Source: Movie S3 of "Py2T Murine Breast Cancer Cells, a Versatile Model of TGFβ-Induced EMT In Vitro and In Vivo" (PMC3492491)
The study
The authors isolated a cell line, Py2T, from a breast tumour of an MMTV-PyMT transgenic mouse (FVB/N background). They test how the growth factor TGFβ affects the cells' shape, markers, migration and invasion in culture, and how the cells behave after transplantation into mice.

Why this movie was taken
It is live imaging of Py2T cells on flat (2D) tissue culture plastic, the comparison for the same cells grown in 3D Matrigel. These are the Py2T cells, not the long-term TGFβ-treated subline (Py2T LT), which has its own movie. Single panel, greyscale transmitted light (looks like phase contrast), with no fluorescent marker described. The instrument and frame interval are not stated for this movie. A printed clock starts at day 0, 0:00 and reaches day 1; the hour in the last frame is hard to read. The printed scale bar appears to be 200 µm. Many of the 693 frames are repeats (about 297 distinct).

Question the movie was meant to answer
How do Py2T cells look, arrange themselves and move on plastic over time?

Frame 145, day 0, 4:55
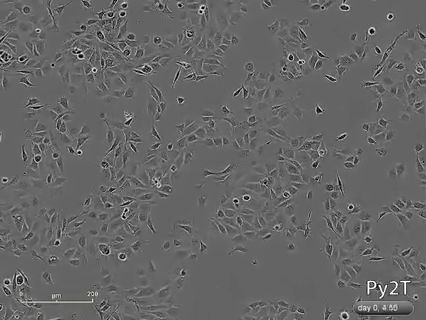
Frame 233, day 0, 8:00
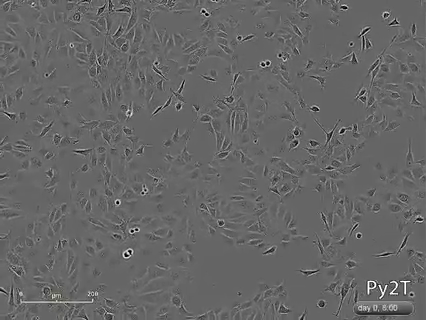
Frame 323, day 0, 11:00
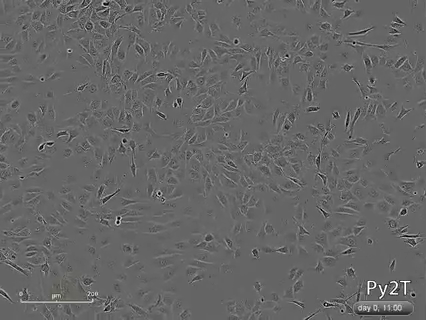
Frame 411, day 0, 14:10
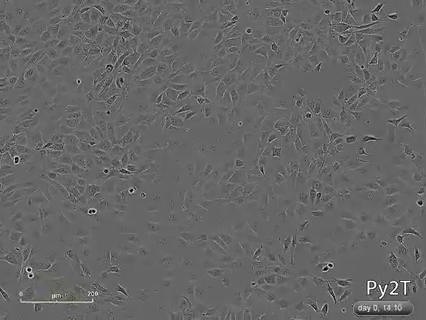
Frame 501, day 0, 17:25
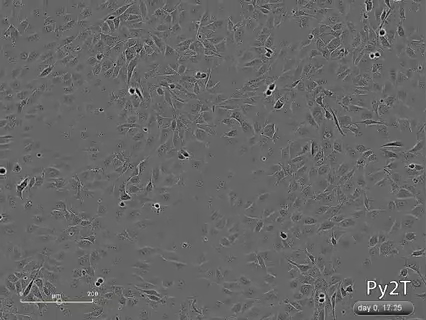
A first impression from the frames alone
A dividing pair elongates, stays joined by a neck, then collapses back into one compact body: possible furrow regression. Seen: a round cell becomes a bright pair by about 10:00. The partners lengthen and pull apart but keep a narrow neck near 11:00. They shorten again through 12:20-13:00, look like one compact body by 14:10 and a single oval near 15:00. Normal daughters should separate or flatten side by side. Known: failed abscission or furrow regression gives tetraploid, binucleate cells, and weak adhesion can starve cytokinesis of the traction that helps daughters part. Inference: some Py2T cells may fail cytokinesis on plastic, a route to aneuploidy in a tumour line. Two round sisters overlapping in projection could look the same.

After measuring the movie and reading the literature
Loose sister cells merge, then reappear as two
One newly divided mouse breast cancer cell did seem to fall back into a single body for hours, but it later showed two bodies again, more likely because two loosely attached sister cells overlapped than because the division was undone.

A round Py2T cell at the left of the field divides at about 10:00. The first reader saw its daughters lengthen, stay joined, draw together and become one oval by 14:10-15:00, and suspected that the division had been undone. The decisive test, a membrane, nuclear or midbody marker, does not exist in this movie. What follows concerns one pair.

The appearance is real. The gap opens in one interval (289 to 291), joint length peaks near 20 px at about 11:00, and the bodies then shorten and circle one another with two lobes visible until 401. From 403 there is one oval.

The story continues past the first reader's window. The oval rides the left border, partly cut off, and is whole again at 555. It stays single until about 21:15, opens into two, partly closes near 22:40, and opens again to the end. The partners never leave separately, so the reader's refutation test is met only in part.

Overlap can produce this picture. In 1 of 15 other long two-lobed tracks in the same movie, a pair goes from two lobes to one oval to two lobes, and its partners then flatten side by side. A single outline is therefore no proof of a single cell. An automated search found 13 round-to-two events in the movie, including this cell's first division, but none at the second opening, which lacks clear mitotic rounding, though narrowly.

Several measurements go the other way. The control's oval stage lasted about 30 minutes, this one at least 1.5 and then 2 hours. Fourteen of 15 other tracks did not merge. The second opening took about four frames, within the one to five seen in divisions, and the control overlap reopened in one frame, so speed decides nothing. Area does not decide either.

I put overlapping, attached sisters at about 75%, and regression followed by a second cleavage at about 18%. Weak adhesion, a surviving midbody and the cause of the long attachment are untested. The paper does not discuss the event in the passages read, and Fig 4, Fig 1 and Fig S4 do not bear on it.

The behaviour is of a published kind. Cells deprived of adhesion stay joined for hours, and in other lines the bodies press together and look like one elongated structure. In suspended fibroblasts true regression is uncommon. What remains new is one example in Py2T on plastic. It gives no rate of failed division and no support for a route to aneuploidy.

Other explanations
1. Furrow regression or failed abscission to a binucleate cell that cleaves again about 11.5 h later: about 18%. For: long single oval; second-opening speed within the range of real divisions. Against: two lobes persisted about 4 h after furrowing; no clear rounding before the second opening; it partly closes and reopens afterwards. Compact area (about 14-16 px at 403-451; 8-14 px at 555-613) against mother (11-14 px) does not decide.
2. The oval returning at 555 is another cell, and the fate of the first is unknown: about 5%. Against: a body is seen at the expected place on the border in all but two distinct frames of 453-553.
3. Dying pair, or drift, focus or repeat-frame artefact: about 2%. Against: no fragmentation by 693, sharp neighbours, duplicates removed, shifts mostly under 3.6 px.

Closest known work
Nearest, PMC3741384 (passages read): mitotic mouse GD25 cells in suspension stay bilobular for at least 9 h and most can still finish division on re-attachment; it says that in other lines the two unseparated bodies quickly make close contact and look like one elongated structure in which the midbody is hard to judge. Same: joined rounded sisters that look merged without regression. Differs: suspension, not sparse cells on plastic. Left as new: only one example in Py2T on plastic.
PMC5823655 (passages read): suspended fibroblasts lose midbody proteins, regression is uncommon, traction later parts the sisters; warns that divided and binucleate states are hard to tell apart.
Seen only as search abstracts: PMC5058720, PMC4571092 (adhesion and stiffness in cytokinesis), PMC5438690 (binucleation in spheroids), PMC11090133 (true late regression in hepatocytes).

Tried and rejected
Dark area as fusion test: does not discriminate. Reopening speed as evidence against a second division: claimed in the first draft, withdrawn after measuring 13 S3 and 15 S4 round-to-two events (automated, not each checked by eye). Length alone: replaced by dip between lobes. Dip is unreliable where a neighbour touches or a bright spot lies inside (for example 601-613, 657-671), so those frames were also judged by eye. Lobe counting mixes in debris and spindle cells, so no failure rate is given. Pairs at (20,171) and (46,196) lose one round partner because it spreads, not by merging.

